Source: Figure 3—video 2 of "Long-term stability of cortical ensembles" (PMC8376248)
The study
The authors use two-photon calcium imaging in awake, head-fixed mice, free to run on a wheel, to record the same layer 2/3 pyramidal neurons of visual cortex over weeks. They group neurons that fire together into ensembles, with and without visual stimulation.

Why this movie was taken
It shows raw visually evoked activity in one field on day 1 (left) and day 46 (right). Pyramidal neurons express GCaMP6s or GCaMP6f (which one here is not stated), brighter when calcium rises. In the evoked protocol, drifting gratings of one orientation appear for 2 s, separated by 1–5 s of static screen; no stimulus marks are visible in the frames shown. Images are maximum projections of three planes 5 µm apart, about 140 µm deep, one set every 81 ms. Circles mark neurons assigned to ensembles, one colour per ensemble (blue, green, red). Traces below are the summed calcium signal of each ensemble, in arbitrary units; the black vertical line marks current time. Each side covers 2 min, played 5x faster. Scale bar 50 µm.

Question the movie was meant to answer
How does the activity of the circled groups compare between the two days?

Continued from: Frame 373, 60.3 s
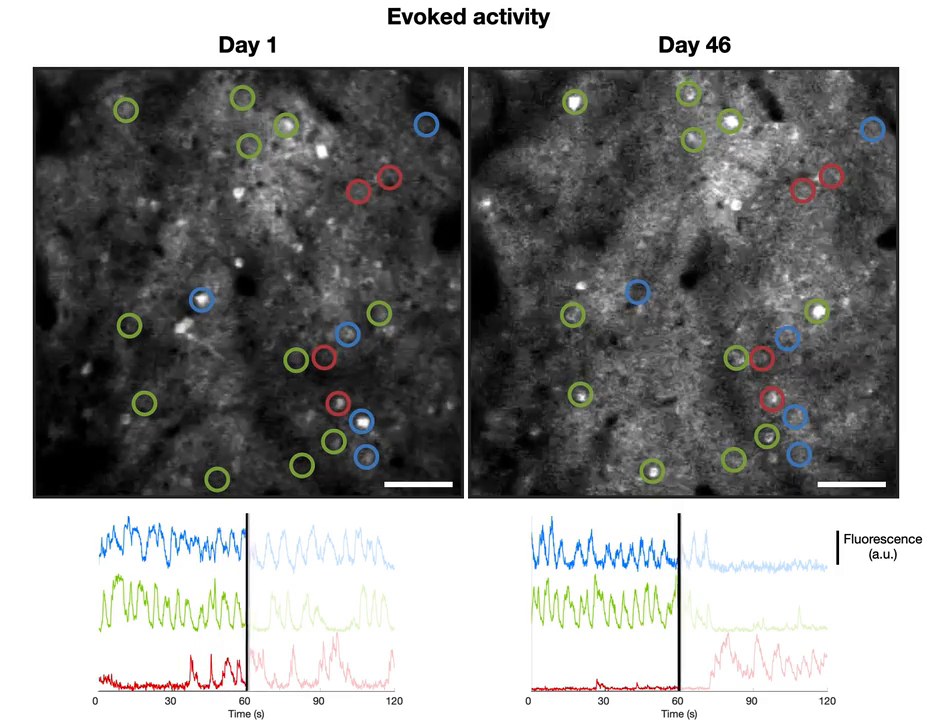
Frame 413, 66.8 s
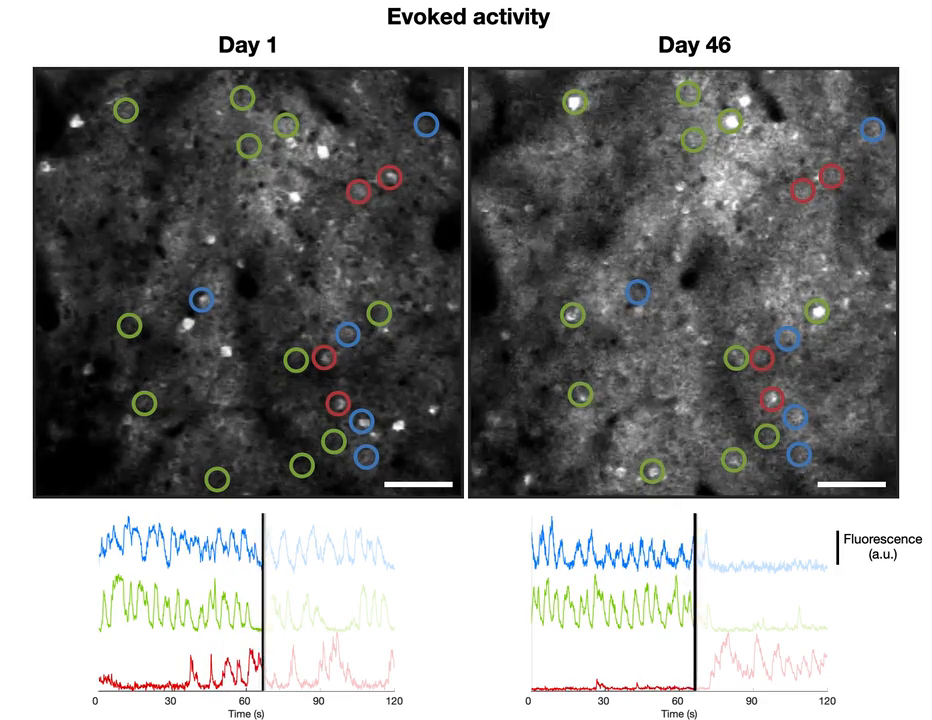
On day 1, the bottom ensemble moves from nearly single-cell activity to shared recruitment, while the middle ensemble falls silent. The member above the top group's lower-right cell flares at 63.6 s. The upper cell of the lower pair brightens with it, outlasts it at 64.7 s and fades by 66.8 s, while the farther of the upper-right pair brightens near 65 s, dips and is rising again at 66.8 s. The overlap of three cells carries their sum to its highest so far, so it no longer rests on one neuron. The middle group's last upper member fades by about 64.5 s and its cells stay at baseline, missing their usual cycle. Because the gratings keep one orientation, competition within the network, adaptation or a change in brain state could each favour one population over the other.

The top group's central cell dims at 63.6 s, partly recovers at 65.7 s, then fades.

Day 46 keeps its old cycle: uncircled bottom neurons flare at 63.6 s, then the middle group's upper-left and right-hand cells return by 64.7 s. Its bottom ensemble remains quiet.

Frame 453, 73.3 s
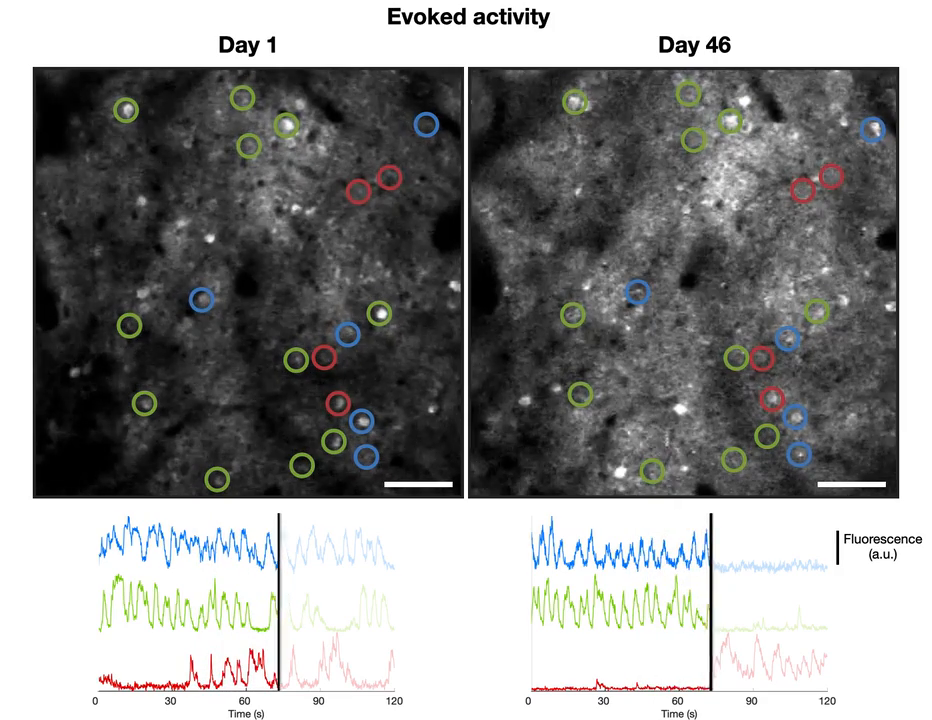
On day 1, activity passes from the bottom ensemble to the top and then the middle one within about 5 s, so the middle group's silence was temporary. The farther cell of the bottom group's upper-right pair is bright until 68.9 s, with the nearer one weakly raised, when the member above the top group's lower-right cell flares. They dim by 70.1 s as the top group's central cell lights, with the lower-right cell strong by 71.2 s. The middle group's upper, right-hand and upper-left cells then rise together at 72.0 s, a tight onset for cells so far apart. Uncircled neurons turn over too, which fits successive stimulus phases recruiting different populations, though network state could contribute.

Day 46 keeps its old alternation: the middle group's upper-left and right-hand cells are bright around 69–71 s and weaken by 72.6 s, when the uncircled bottom neurons are bright. The top group's upper-right cell brightens by 73.3 s, as the middle group's upper-left cell starts to rise again. The bottom group's somata are still at baseline.

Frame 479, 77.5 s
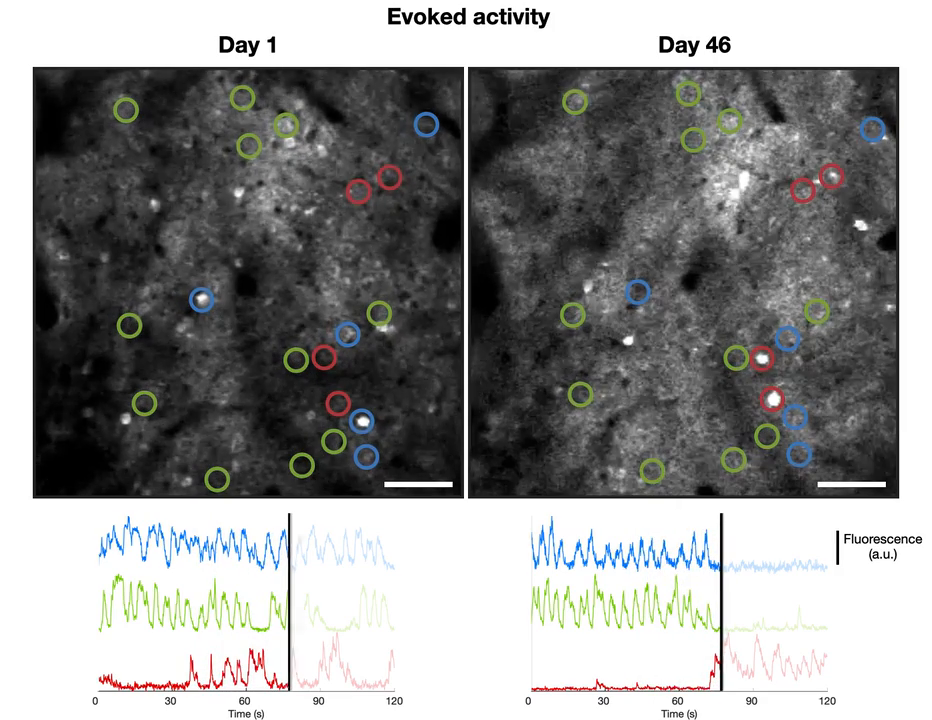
On day 46, activity passes from the middle ensemble to the long-silent bottom one, so cells grouped together can still be recruited within the same few seconds. The middle group first fires one more bout: its upper-left cell peaks at 73.9 s and its right-hand cell at 74.8–75.4 s, and both fade by 76.9 s. The bottom group's member above the top group's lower-right cell jumps to a bright level at about 74.5 s, and the nearer of the upper-right pair flares briefly near 75 s. The upper cell of the lower pair follows by 76.9 s and the farther upper-right cell by 77.5 s. The two lower neurons probably dominate the sum, but all four join within about 3 s. New uncircled neurons also light up, pointing to a field-wide change. With gratings of a single orientation, a shift in network or brain state is a likelier cause than a new stimulus, though neither is recorded here.

Day 1 hands activity from the middle group to the top one: the lower-right cell leads by 75.4 s and the central cell follows by 76.9 s. Its bottom group stays near baseline.

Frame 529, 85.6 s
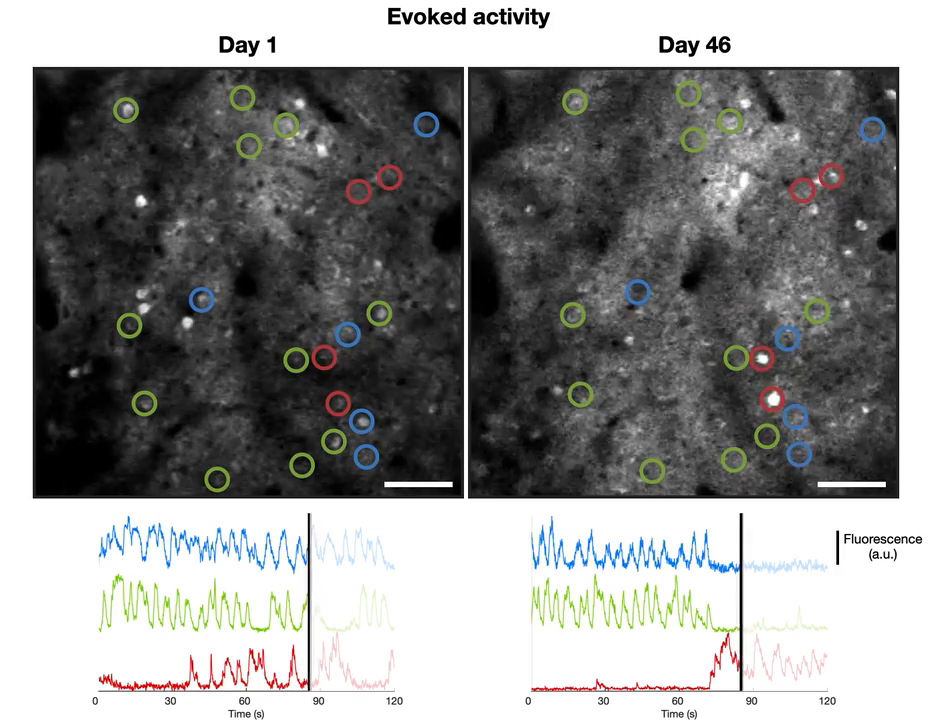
On day 46, the bottom ensemble takes over while the top and middle ensembles fall silent, so activity has shifted to a different population rather than simply weakened. Its two dominant cells stay lit throughout, longer than one 2 s grating, perhaps because indicator decay bridges repeated firing. The farther of its upper-right pair strengthens around 80–82 s and has weakened by 85.6 s. Uncircled neurons still brighten and fade in an otherwise unchanged field, making bleaching or focus drift unlikely causes of the silence. One uncircled neuron at the bottom, which earlier fired opposite the middle group, flares again near 83.4 s, so rhythmic input probably continues. In this field's recording without gratings on day 46, the same middle cells and lower bottom cells also trade places, in blocks of about 20–30 s, so such a switch does not need a new stimulus; internal dynamics are a strong candidate.

Day 1 keeps all three ensembles in rotation. The middle group's upper-left, left-hand and right-hand members brighten at 78.8 s. Two bottom-group cells follow: the upper of the lower pair from 80.3 s and the farther of the upper-right pair at 81.6 s. The top group's central cell returns by 82.9 s with the uncircled soma below it, and the middle group's upper-left cell by 85.6 s. This repeats the bottom–top–middle order seen near 70 s, suggesting sequential drive.

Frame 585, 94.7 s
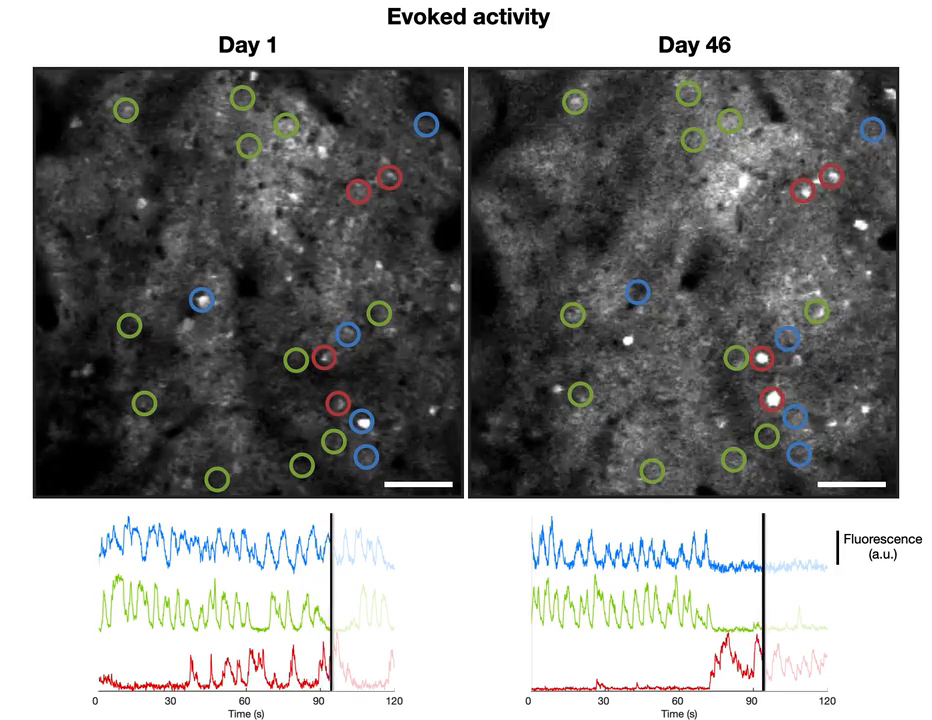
The bottom ensemble on day 46 fires a second large bout, with all four members bright together, so the new activity pattern recurs and recruits the group more completely. The upper cell of the lower pair dims to a minimum near 88.5 s and is bright again by 93.2 s. The nearer of the upper-right pair, only briefly lit before, joins it and stays lit at 94.7 s, with the farther one also bright. The top group remains silent. In the middle group the right-hand cell flares at 93.7 s while most others stay near baseline, so one member can respond almost without its ensemble.

On day 1, middle-group cells are bright at 87.1 s, the top group's central and lower-right cells at 88.7–90.2 s, and an upper middle cell again at 91.6 s. Three bottom members are lit at 93.2 s, then both top cells at 94.7 s. Bottom again precedes top, but the extra middle response breaks the bottom–top–middle order; trial-to-trial variability under one repeated grating, or shifting network state, could explain it.

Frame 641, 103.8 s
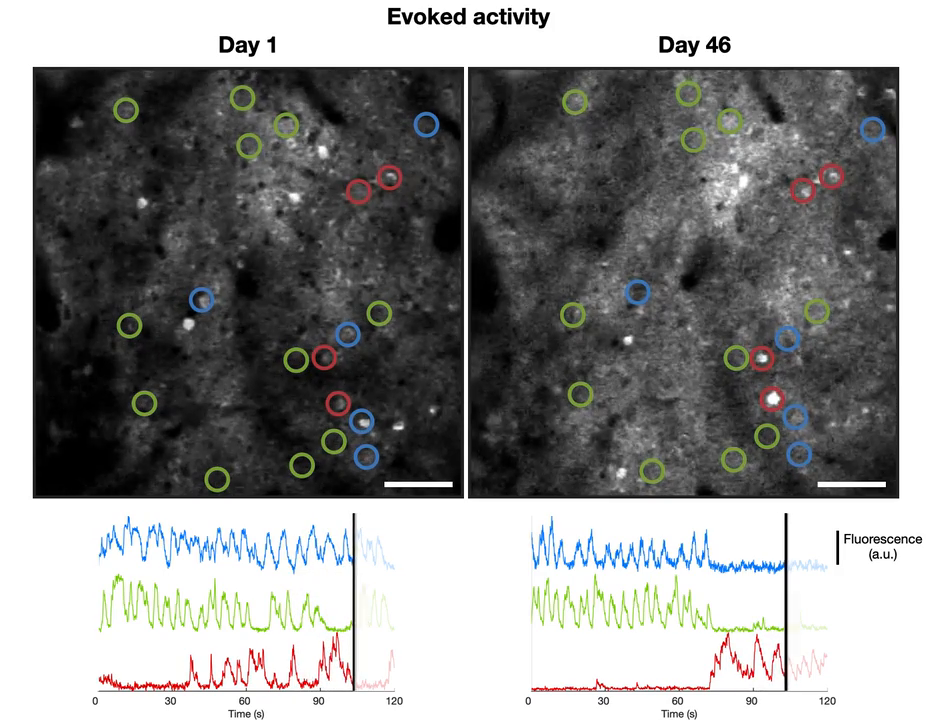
On both days the bottom ensemble responds while the middle one is mostly quiet. On day 1 the middle cells stay at baseline, as if the drive to them were temporarily missing, and the bottom group partly alternates with the top. The top group's central cell fades by 97.8 s as three bottom members brighten; two of them peak near 99 s, in the group's largest response of the day. The top group's lower-right cell overlaps with them, weakening only by about 99 s. The nearer of the upper-right pair stays faint, so recruitment is strong but still incomplete. The lower bottom cells fade by about 101 s, the farther upper-right one later, and both strong top cells flare by 102.3 s. The uncircled soma below the central cell lights up first, by 100.7 s, and outlasts it.

On day 46, the upper cell of the bottom group's lower pair dims near 99 s and returns by about 100.7 s, while its neighbour stays bright. An uncircled left-side neuron also disappears and returns by 100.7 s, which suggests rhythmic drive shared beyond the ensemble, probably by gratings. The middle group's silence is not complete: its upper-left and right-hand cells flare together at 96.3 s and fade within about 1.5 s, so they can still respond while the bottom group dominates.

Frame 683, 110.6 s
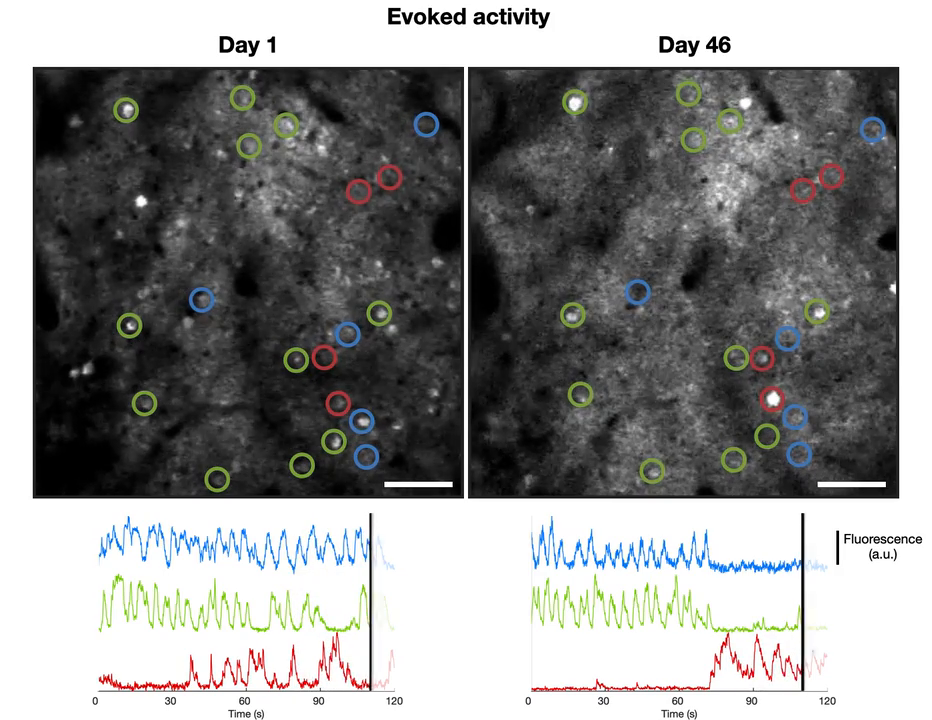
The middle ensemble returns on both days, and the same three cells lead it: the upper-left, left-hand and right-hand members. On day 46 they light up together only by 110.6 s, after about 35 s with no more than brief flares in one or two cells. These cells therefore kept their ability to respond, and missing drive or suppression probably explains the silence better than lost indicator or a shifted focus. The top group stays almost quiet, with only a small rise in its upper-right cell, so the returning input is selective, or the top group is still suppressed. In the bottom group, the cell above the top group's lower-right member stays bright while its partners dim, so the two ensembles overlap through one persistent neuron.

Day 1 shows a handover instead. The top group's central and lower-right cells are bright at 107.2–108.3 s. The middle group's upper-left cell joins by 108.3 s, and its left-hand and right-hand cells by 109.5 s as the central cell fades. An uncircled upper-left neuron follows the middle group. The bottom ensemble stays near baseline.

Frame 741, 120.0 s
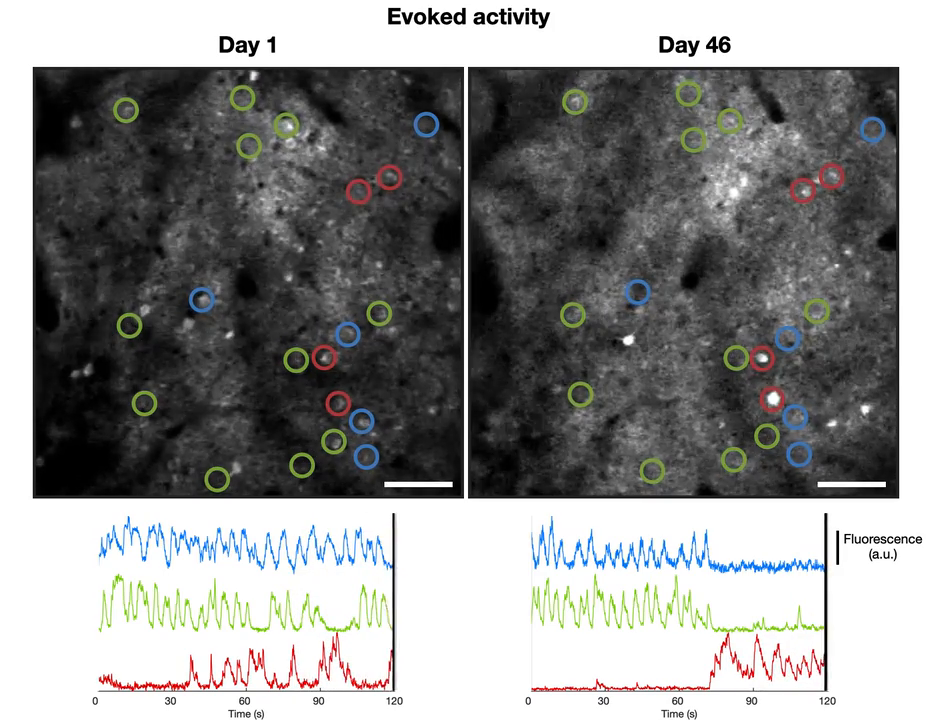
The recording ends with the bottom ensemble active on both days while the middle one is quiet or fading. On day 1, the top and middle groups first alternate twice. The top group's central cell and the uncircled soma below it are bright at 112.2 s, dip near 114.2 s as the middle group's upper-left and left-hand cells flare, and return at 115.5–116.9 s. As they fade again, the middle group's upper cell and the one beside the bottom group's lower pair flare at 118.4 s, with the upper-left cell. By 120.0 s both groups are falling and the upper cell of the bottom group's lower pair is brightening, so recruitment is again partial.

On day 46, the middle group's upper-left cell is dim by 112.2 s, so its return was one brief bout. In the bottom group one lower cell stays bright while its neighbour brightens near 112, 116 and 120 s, probably at successive gratings, and the nearer upper-right cell is lit at 114–117 s.

Across both recordings, many of the same neurons remain responsive and recur with their groups, but their contributions and the ensembles' timing differ. Network or brain state could explain this, and summed traces cannot prove stable coactivity.

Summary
Layer 2/3 pyramidal neurons receive visual and recurrent input, and GCaMP reports their spiking as slower calcium transients. Three intermingled ensembles fired in repeated bouts, often 4–7 s apart, which is compatible with the 3–7 s grating cycle. Bouts often recruited only some members, and neighbouring uncircled cells often joined. The drawn sums run about 2 s ahead of the images, so times here follow the cells.

On day 1, the top and middle ensembles were active from the start, partly alternating. The bottom one joined near 39 s, often through one or two cells. The middle ensemble fell quiet at about 64–71 s and 95–105 s, then returned.

On day 46, the top and middle ensembles alternated until about 75 s, while the bottom one stayed nearly silent apart from single-cell flares. The bottom ensemble then took over to the end, with brief middle flares near 94 and 96 s and a fuller bout near 110 s. The protocol uses one orientation, so brain state, adaptation or network dynamics are likelier causes than a changed stimulus.

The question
The movie answers it partly. All three groups are active on both days, and many of the same neurons recur with their groups. At 52.9 s, middle-group members, including the upper-left cell, are bright on both days; at 120.0 s, bottom-group cells are active on both. Yet timing and contributions differ: at 85.6 s, day 46 has only the bottom ensemble active, whereas day 1 still rotates all three. At 30.8 s, one bottom cell on day 46 fires without its partners. The companion recording without gratings adds support: eight of the eleven middle cells are grouped together there too, as are the two lower bottom cells, on both days. But one top-group cell, the upper-right one, is grouped with the middle cells there, so membership depends partly on context. Summed traces can be carried by one or two cells, and without stimulus marks or a chance-level control, the movie illustrates ensemble recurrence but cannot establish stable membership.

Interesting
1. On day 46, near 75 s, activity switches between ensembles within seconds and mostly stays switched. Without gratings, the same middle and lower bottom cells also trade places in blocks of 20–30 s (correlation −0.86), so the switch probably reflects internal dynamics. Meanwhile one uncircled neuron at the bottom of the field keeps flaring, usually every 4–8 s, before and after it, so rhythmic input seems to continue. Running is one candidate, since it raises visual responses in this cortex [PMC5030095]. The switch is clear; its cause is unknown. Aligning it with wheel speed, pupil size and stimulus logs, over many sessions, would test this.

2. Some neurons fire between middle-group bouts, notably uncircled cells at the bottom of the field on day 46. Until the switch they follow the top group (correlation about 0.85) and oppose the middle one (about −0.55). They might respond to grating offset or to the static screen, or be suppressed during gratings; in other recordings some visual-cortex neurons are specifically inactivated by gratings, with faster calcium decay that suggests inhibition [PMC11015011]. The opposite timing is well supported, its cause is not. Stimulus-aligned averages would separate these, followed by silencing selected interneurons.

3. The top group's leading cells differ: central and lower-right on day 1, upper-right and upper right-side on day 46. The central and lower-right cells are also active on day 1 and nearly flat on day 46 without gratings, so a missing visual drive is not enough to explain their silence. Membership might persist while individual gain drifts, and behavioural state can add to apparent drift [PMC9481246], though indicator expression or plane alignment could mimic this. I am fairly sure of the difference. Normalised single-cell traces across intermediate days, with a structural marker, would test it.

